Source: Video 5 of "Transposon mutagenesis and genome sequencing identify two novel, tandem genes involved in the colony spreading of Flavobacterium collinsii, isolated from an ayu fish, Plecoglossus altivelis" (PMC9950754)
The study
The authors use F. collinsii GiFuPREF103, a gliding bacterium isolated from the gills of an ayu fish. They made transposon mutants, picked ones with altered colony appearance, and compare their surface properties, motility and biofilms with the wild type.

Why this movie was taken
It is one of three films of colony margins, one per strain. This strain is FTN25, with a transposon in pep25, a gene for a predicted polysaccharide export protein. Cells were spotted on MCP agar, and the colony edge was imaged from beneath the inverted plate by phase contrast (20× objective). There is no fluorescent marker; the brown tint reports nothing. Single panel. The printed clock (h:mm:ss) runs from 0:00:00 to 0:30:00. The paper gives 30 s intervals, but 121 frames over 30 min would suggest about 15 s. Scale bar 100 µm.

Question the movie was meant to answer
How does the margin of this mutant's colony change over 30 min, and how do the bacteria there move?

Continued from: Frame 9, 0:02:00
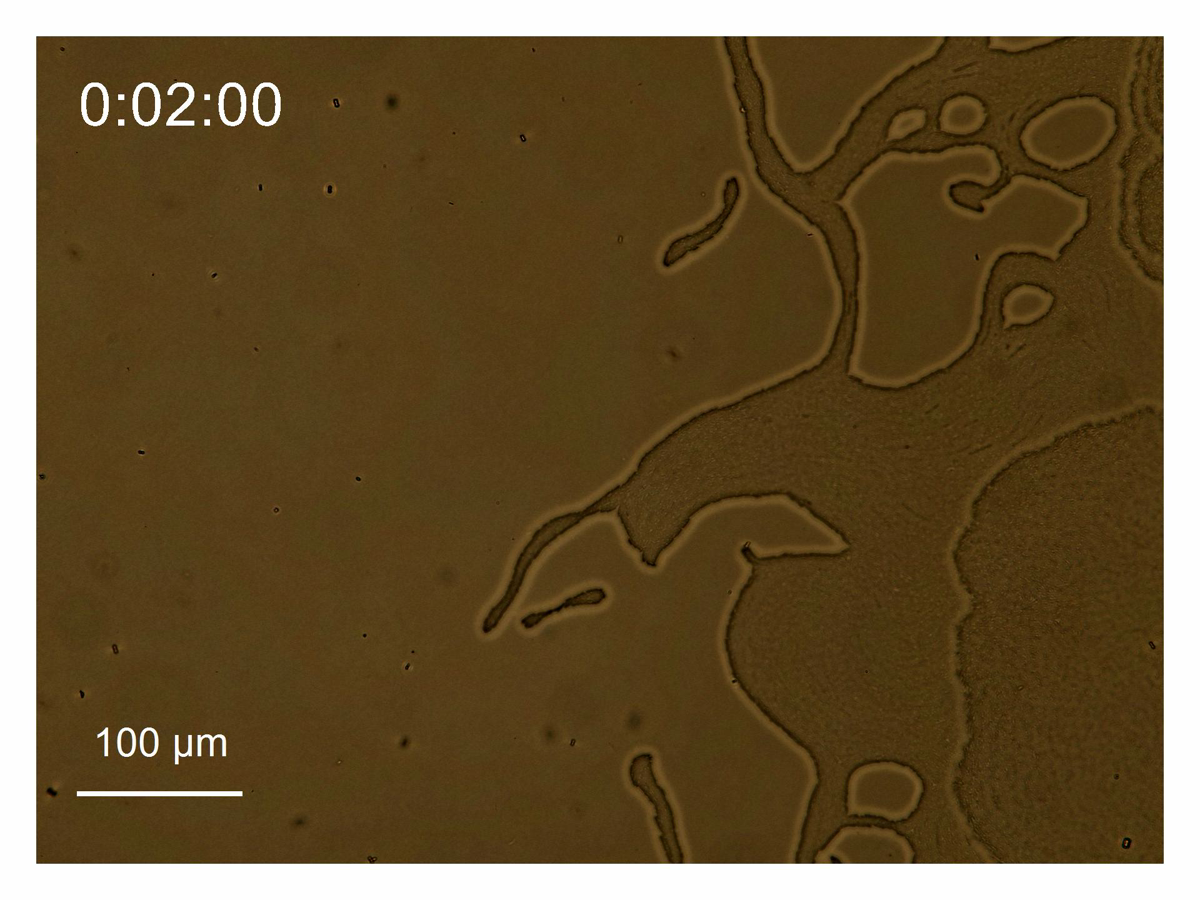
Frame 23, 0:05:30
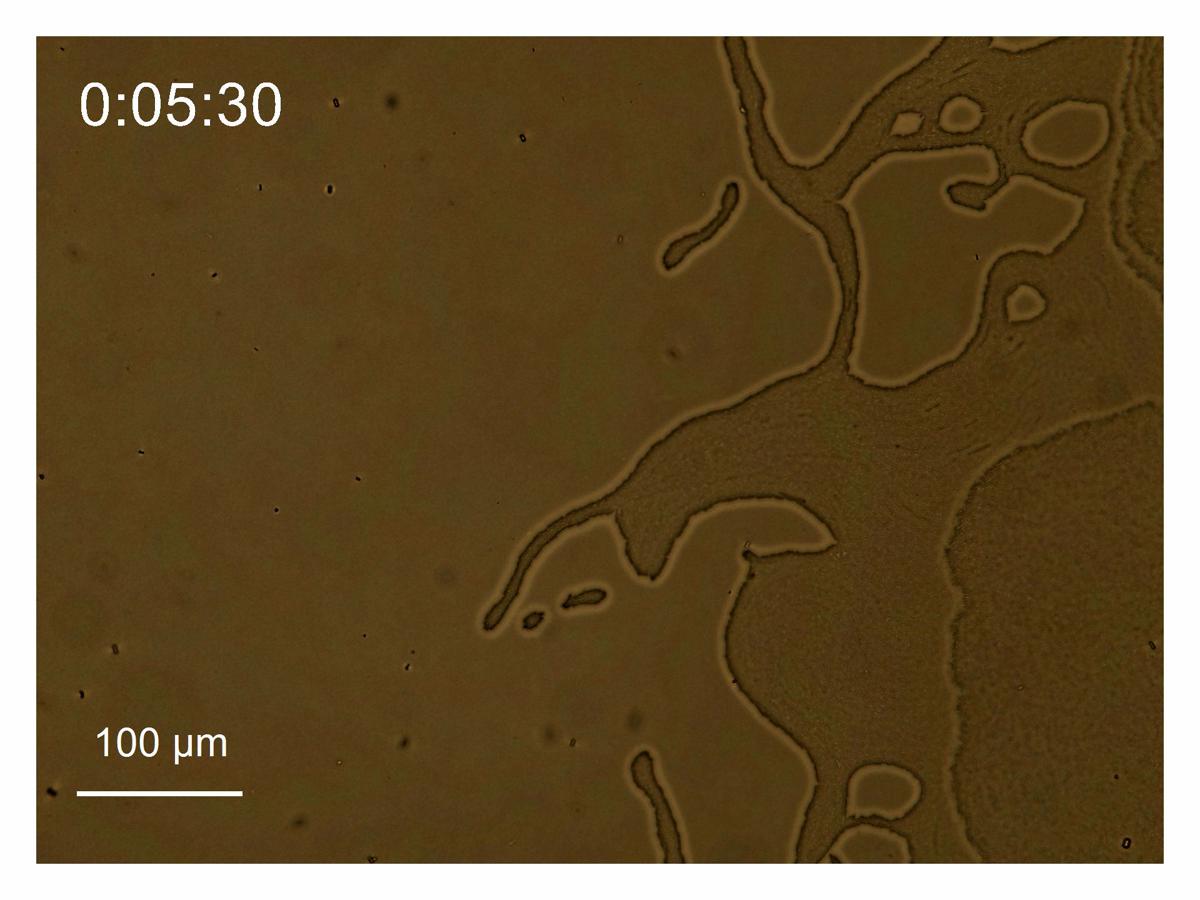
Cells streaming through the sheet are now visibly extending the spur. Its tip has advanced 7-8 µm since 0:02:00, averaging about 0.035 µm per second, close to the 0.04-0.06 µm per second at which the film behind it slides the same way. The long arm's tip has stayed put, perhaps drawing back 1-2 µm on the way, while its narrow neck has thickened from about 9 to 11 µm, so cells enter the arm without yet lengthening it. Cells have also filled in gaps: the enclosed patch nearest the thicker inner mass has lost about a quarter of its width, others have shrunk less, and the wedge-shaped bay is about 7 µm shorter. The inner mass's edge has moved outward by 3-6 µm.

The lower raft has split into groups roughly 25 and 11 µm long. Its thin waist narrowed and parted between 0:03:00 and 0:03:30, by opposed gliding or by surface water drawing the cells into two clumps. The upper raft's inner end has drawn back about 3 µm. Water and cohesion could also help close gaps, but they explain the lengthening spur and the directed flow less easily. Together these changes favour slow collective gliding in FTN25, with growth as a possible second push.

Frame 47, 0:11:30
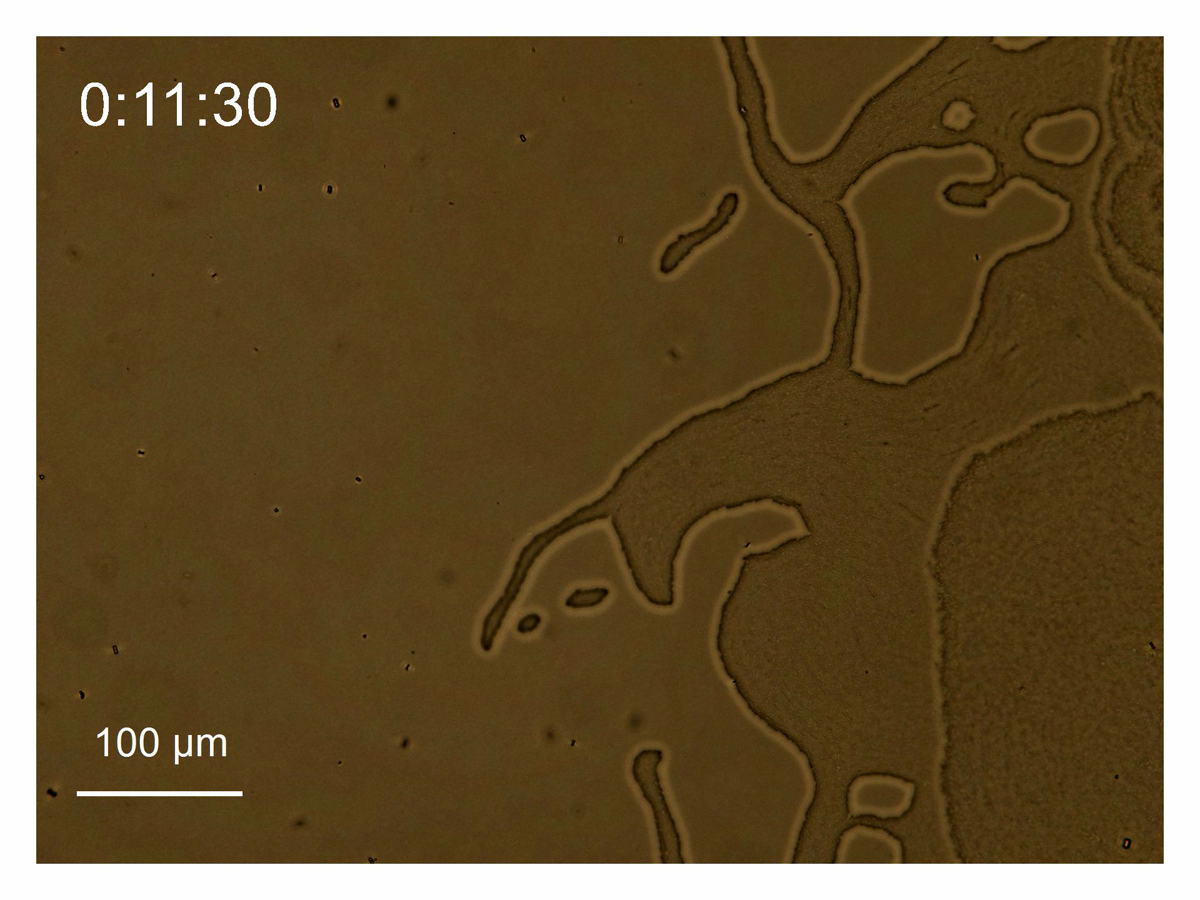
Groups of cells keep remodelling the sheet: they stream into a few projections and fill internal gaps, while much of the outer edge barely moves. The spur has lengthened by about another 16 µm and narrowed to a finger, quickest until about 0:08:30 (near 0.06 µm per second) and slower after. The long arm's tip, still until now, has advanced roughly 12 µm. The film feeding both slides toward them as a coherent stream, at about 0.04 µm per second early in this period and 0.02-0.04 later. Two enclosed patches have closed, others have shrunk, and the bay beside the spur has retreated about 16 µm as its sharp corner smoothed out.

The upper raft has shortened: its inner end drew back about 7 µm while its outer end gained about 3 µm, without loss of cell-covered area. That looks like a cohesive group rounding up and shifting outward together. Smoothing and gap closure fit cohesion and surface water, with some help from growth, but those forces alone would not readily feed a narrow finger, so coordinated gliding probably drives it. The inner mass has crept roughly 9 µm over the sheet, perhaps by gliding, growth or both. The lower rafts have split no further.

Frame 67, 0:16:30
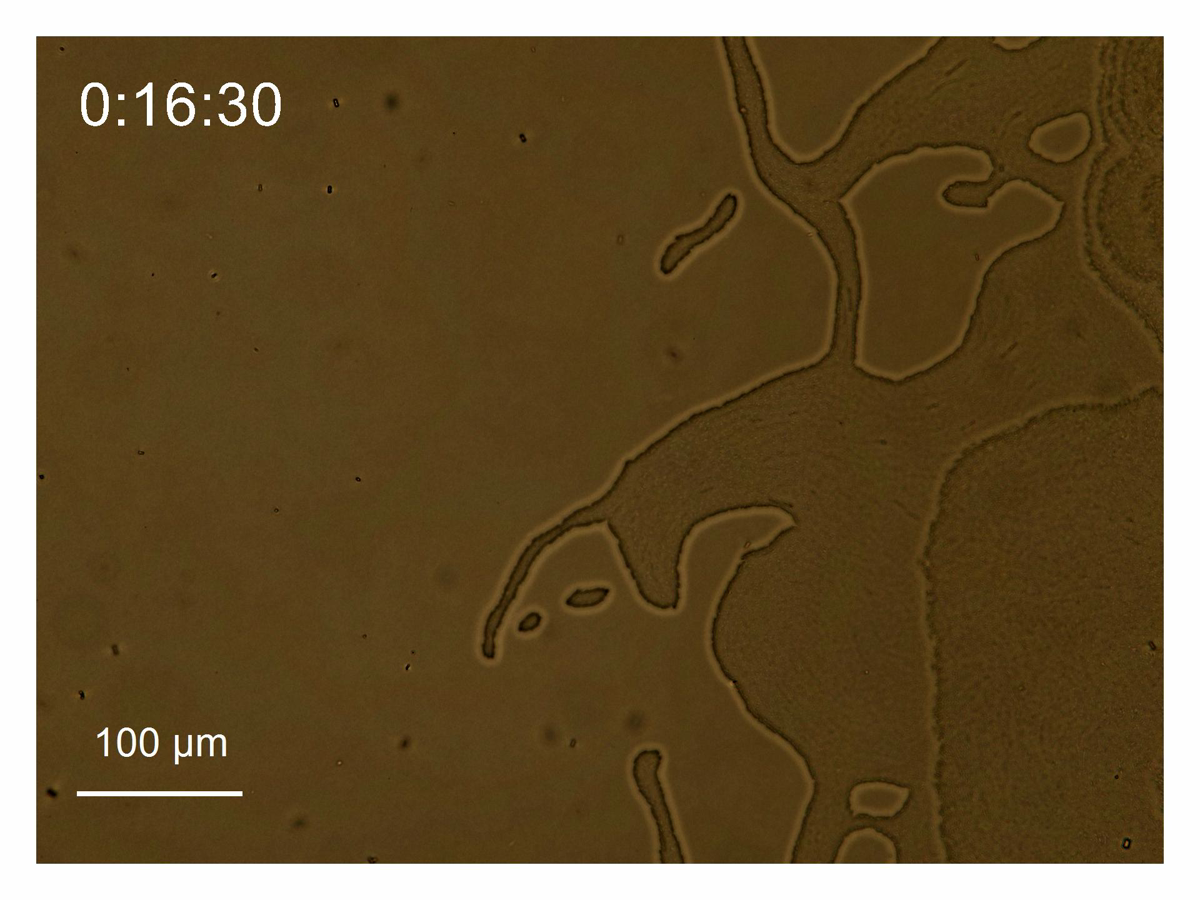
Cells keep filling the sheet's internal gaps and the inner mass keeps spreading over it, but the stream feeding the front has slowed and projection has slowed with it. The film now slides toward the spur at only 0.01-0.02 µm per second, about a third of its early speed. The spur has gained 1-2 µm, below 0.01 µm per second, and the long arm's tip about 5 µm. The round gap in the upper branch, nearly 20 µm across at 0:11:30, was a pinpoint by 0:15:30 and has closed. The larger gap beside it is about a fifth narrower, and the bay behind the spur has lost roughly another 10 µm. The inner mass's edge has crept outward 4.5-7 µm, up to 10 µm in one place.

The sheet's rounded edge facing the spur has advanced about 4 µm onto bare agar. The front thus advances in spells and in different places, perhaps as cells reverse or as friction with drier agar catches up with them. A steady push from growth would not slow this much in a few minutes, so changing gliding or friction is the likelier cause. Gaps walled by cells close inward from every side, which cohesion and surface water would favour without much gliding. The detached rafts have barely moved, so a small group alone gains little net ground.

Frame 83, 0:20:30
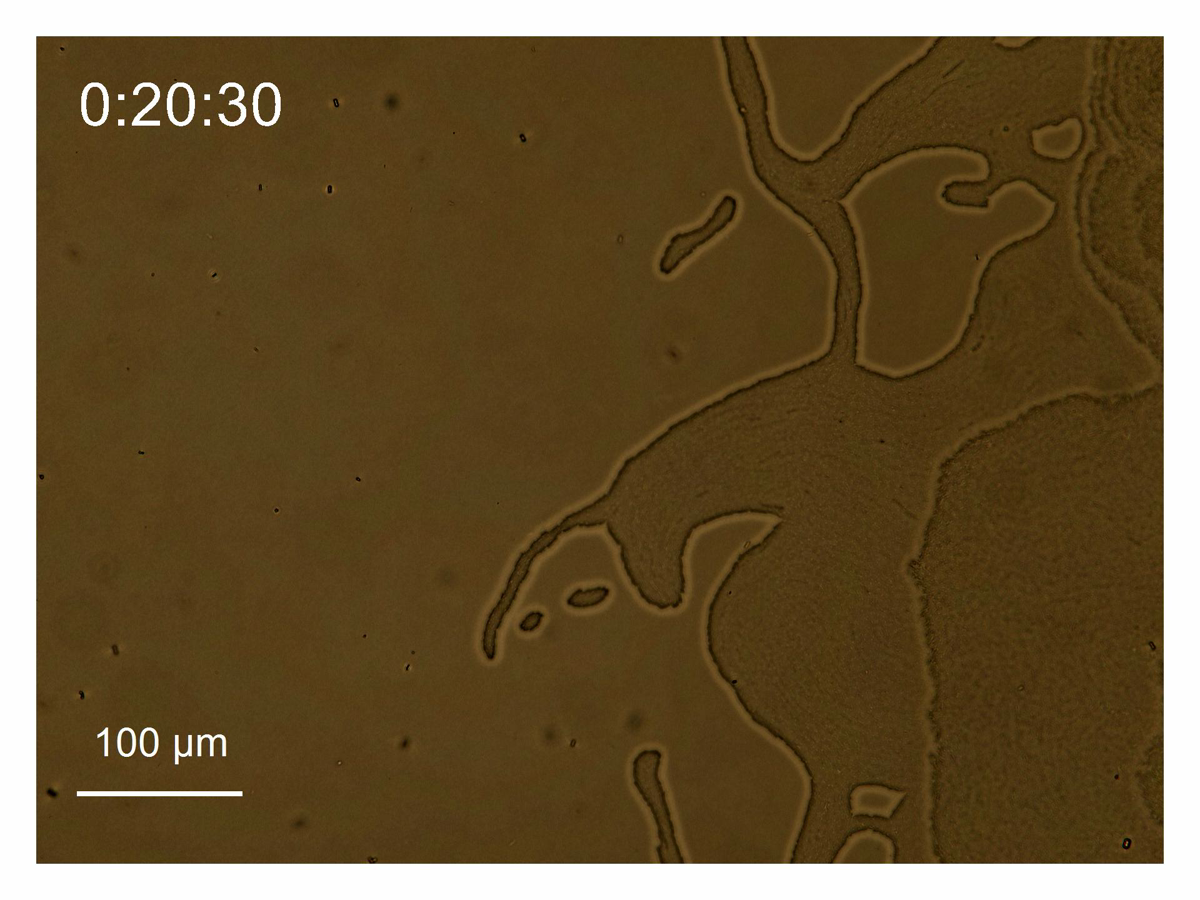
The colony is now filling in behind projections that have stopped. The long arm's tip and the detached rafts have not clearly moved in four minutes. The spur has gained no clear length but has broadened by about 3 µm on the side facing the bay, so cells are still entering it and spreading sideways; the stream toward it is down to about 0.015 µm per second or less. The bay's tip has retreated another 8 µm or so, and the enclosed gaps beside the inner mass are slightly smaller. The outer edge is not frozen: the rounded edge below the spur has crept about 3 µm and the sheet's long upper flank about 2 µm onto bare agar.

The inner mass remains a consistent mover, its edge creeping 2-6 µm over the sheet, roughly 0.01-0.025 µm per second, and its two lobes meet in a notch. Cells there travel over an existing film, probably wetter and richer in surface polysaccharide than bare agar, which could ease gliding, while growth may push from behind. If so, bare agar limits spreading in FTN25 more than a lack of motility, but single cells remain untraceable.

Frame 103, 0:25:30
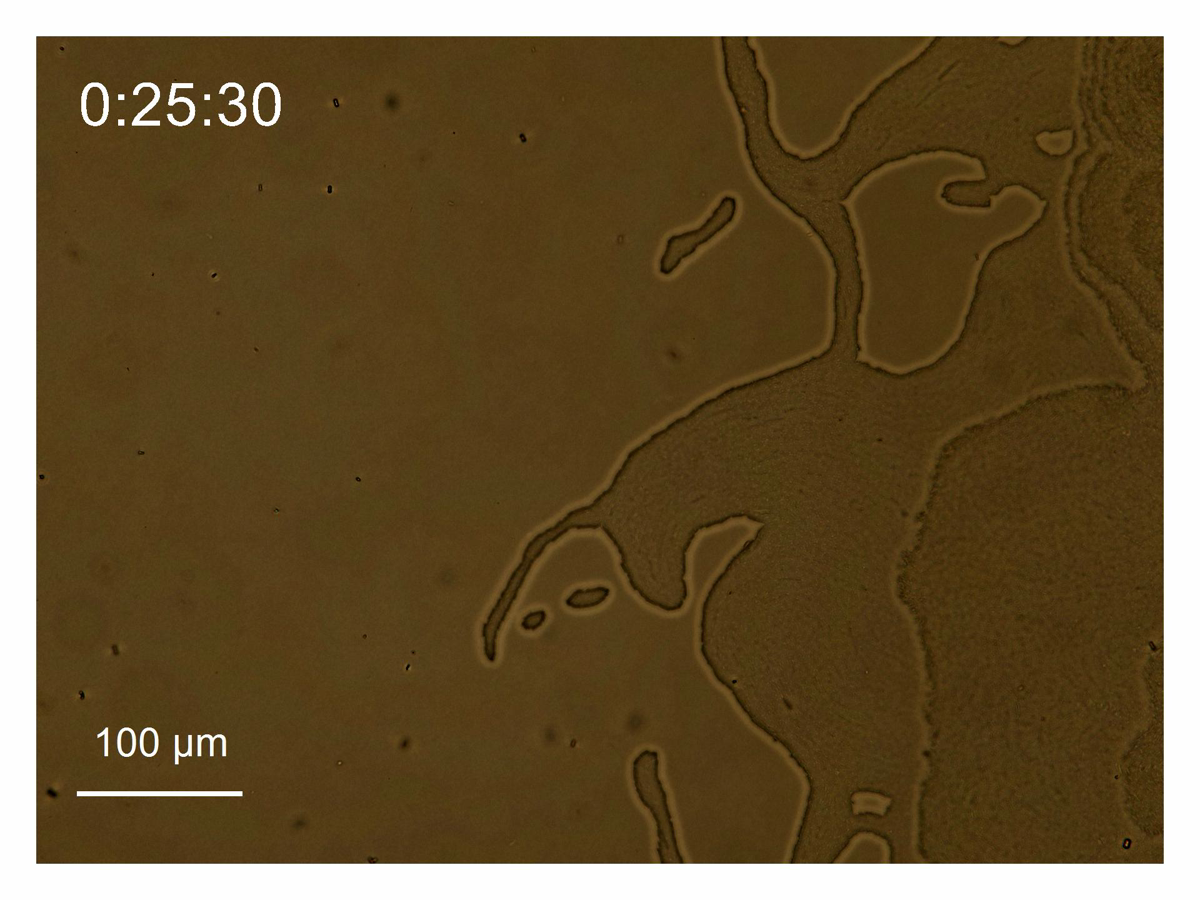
Cells keep consolidating the colony while its projections stay stalled and its broad edges creep. The long arm's tip, the spur's tip and the upper raft have hardly moved in five minutes, but the bay's inner end has retreated by roughly 12 µm. Its mouth has narrowed as the sheet's rounded edge beside the spur bulged outward by about 4 µm. That bulge moves as fast where it faces open agar as where it faces the spur, and the sheet's upper flank near the arm has gained about 3 µm, so cells do still cover new agar along broad fronts. Movement is quickest in the recess, probably because surface water and cohesion help draw cells in there.

The inner mass has crept another 3-7 µm over the sheet, about 0.01-0.02 µm per second, and the notch between its lobes has filled by roughly 15 µm. Its edge now reaches the small upper gap, which has lost roughly a quarter of its width, and the lower gap has shrunk similarly. With the fastest inflow directed over existing film, the margin should thicken. Growth and collective gliding could both supply it, and neither can be separated without resolving single cells.

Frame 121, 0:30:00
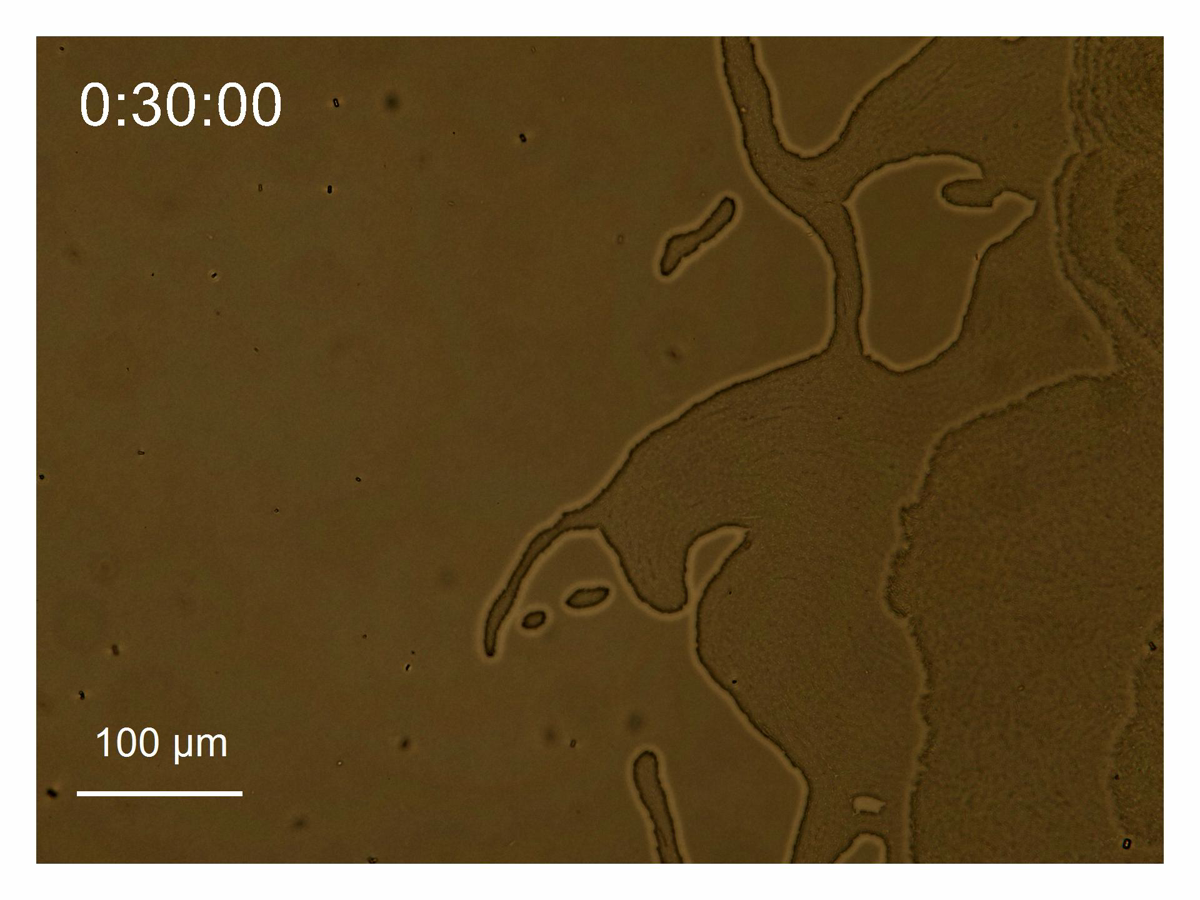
Cells end the half hour still thickening the colony behind a front that moves only by slow creep. The small upper gap was already closed by 0:29:00, as the inner mass reached it, and the lower gap has lost nearly half its area. The inner mass's lobes have crept another 2-6 µm over the sheet, and the notch between them has filled by 15-18 µm. Behind them, the edge of a thicker layer has moved outward by about 8 µm. Successive layers of cells thus seem to be advancing over earlier ones.

The bay has shortened by about 9 µm and narrowed, and the rounded edge beside the spur has gained another 3 µm, while the long arm's tip, the spur's tip and the rafts have gained no clear ground. FTN25 therefore makes a cohesive, remodelling margin that advances only locally onto bare agar. Collective gliding probably contributes, alongside growth and surface water. Single cells cannot be followed here, but FTN25 rods do glide individually on glass in the same study's film of this mutant. In the matching wild-type film, many small rafts roam the agar and arms keep breaking and rejoining, so this quiet, cohesive margin may be linked to losing pep25; one film per strain cannot prove it.

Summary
FTN25 cells form a cohesive film with thicker layers behind it, and the film moves mainly as a slow stream. In related flavobacteria, cells glide using surface adhesins driven by an envelope motor, and groups of cells probably do so here. From the first minute the sheet slid toward the long arm and spur at about 0.04-0.06 µm per second, while a slit 28 µm long closed by 0:02:00 and the outer edge hardly moved. The spur then lengthened by about 23 µm between 0:02:00 and 0:11:30 (near 0.04 µm per second), and the long arm gained about 17 µm between 0:05:30 and 0:16:30. By 0:03:30 the lower raft had split in two. The stream fell below about 0.02 µm per second as both tips stopped, yet the bay kept retreating, roughly 60 µm in all, and enclosed gaps closed or shrank. The thicker inner mass crept 28-40 µm over the sheet along most of its edge, near 0.02 µm per second from start to end. Broad outer edges crept too, 7-20 µm, so the colony mostly fills in and thickens while slowly covering new agar.

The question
The change at the margin is clear: comparing 0:02:00, 0:16:30 and 0:30:00 shows local, intermittent projection, gap filling, slow creep of broad edges and steady advance of the inner mass. How the bacteria move is partly answered. Neighbouring cells travel together, keeping their pattern for tens of seconds, toward the projections that lengthen. Directed flow that slows severalfold in minutes favours collective gliding over steady growth, but growth and capillary forces are not excluded, and no single cell can be followed. The motor probably works in this mutant, since FTN25 rods on glass in the companion film glide at just under 1 µm per second (wild type about 1.1). The companion wild-type margin looks very different: an open network with some twenty loose rafts, which typically move about 0.06 µm per second and up to 0.2, while FTN25's few rafts hardly move. Losing pep25 may thus leave gliding but make the margin more cohesive or more strongly held. One film per strain, with no complemented strain, cannot prove this.

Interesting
Thicker layers outlast the front. At 0:30:00 several stepped edges lie behind the margin, and the inner mass kept its pace after the tips stalled. Existing film may be an easier surface than bare agar. The movement is certain, the cause a guess. Varying agar wetness, or blocking division while leaving gliding intact, would separate them.

Isolated rafts rearrange. The lower one split, and between 0:02:00 and 0:16:30 the upper raft's inner end drew back about 10 µm while its outer end gained 3-5 µm, with no loss of area. Cohesion rounding up the group would explain the shortening; active gliding is plausible but unproven. High-magnification tracking, with and without a proton-gradient uncoupler, would test this.

Streaks form arcs through the sheet around the bay from the first minute, and the film slides along those that lead to the spur. Cells are therefore probably aligned with the stream. I am confident of the flow, less so of what single cells do within it. Sparse fluorescent cells would show whether individuals keep their neighbours or reverse and slip past them.

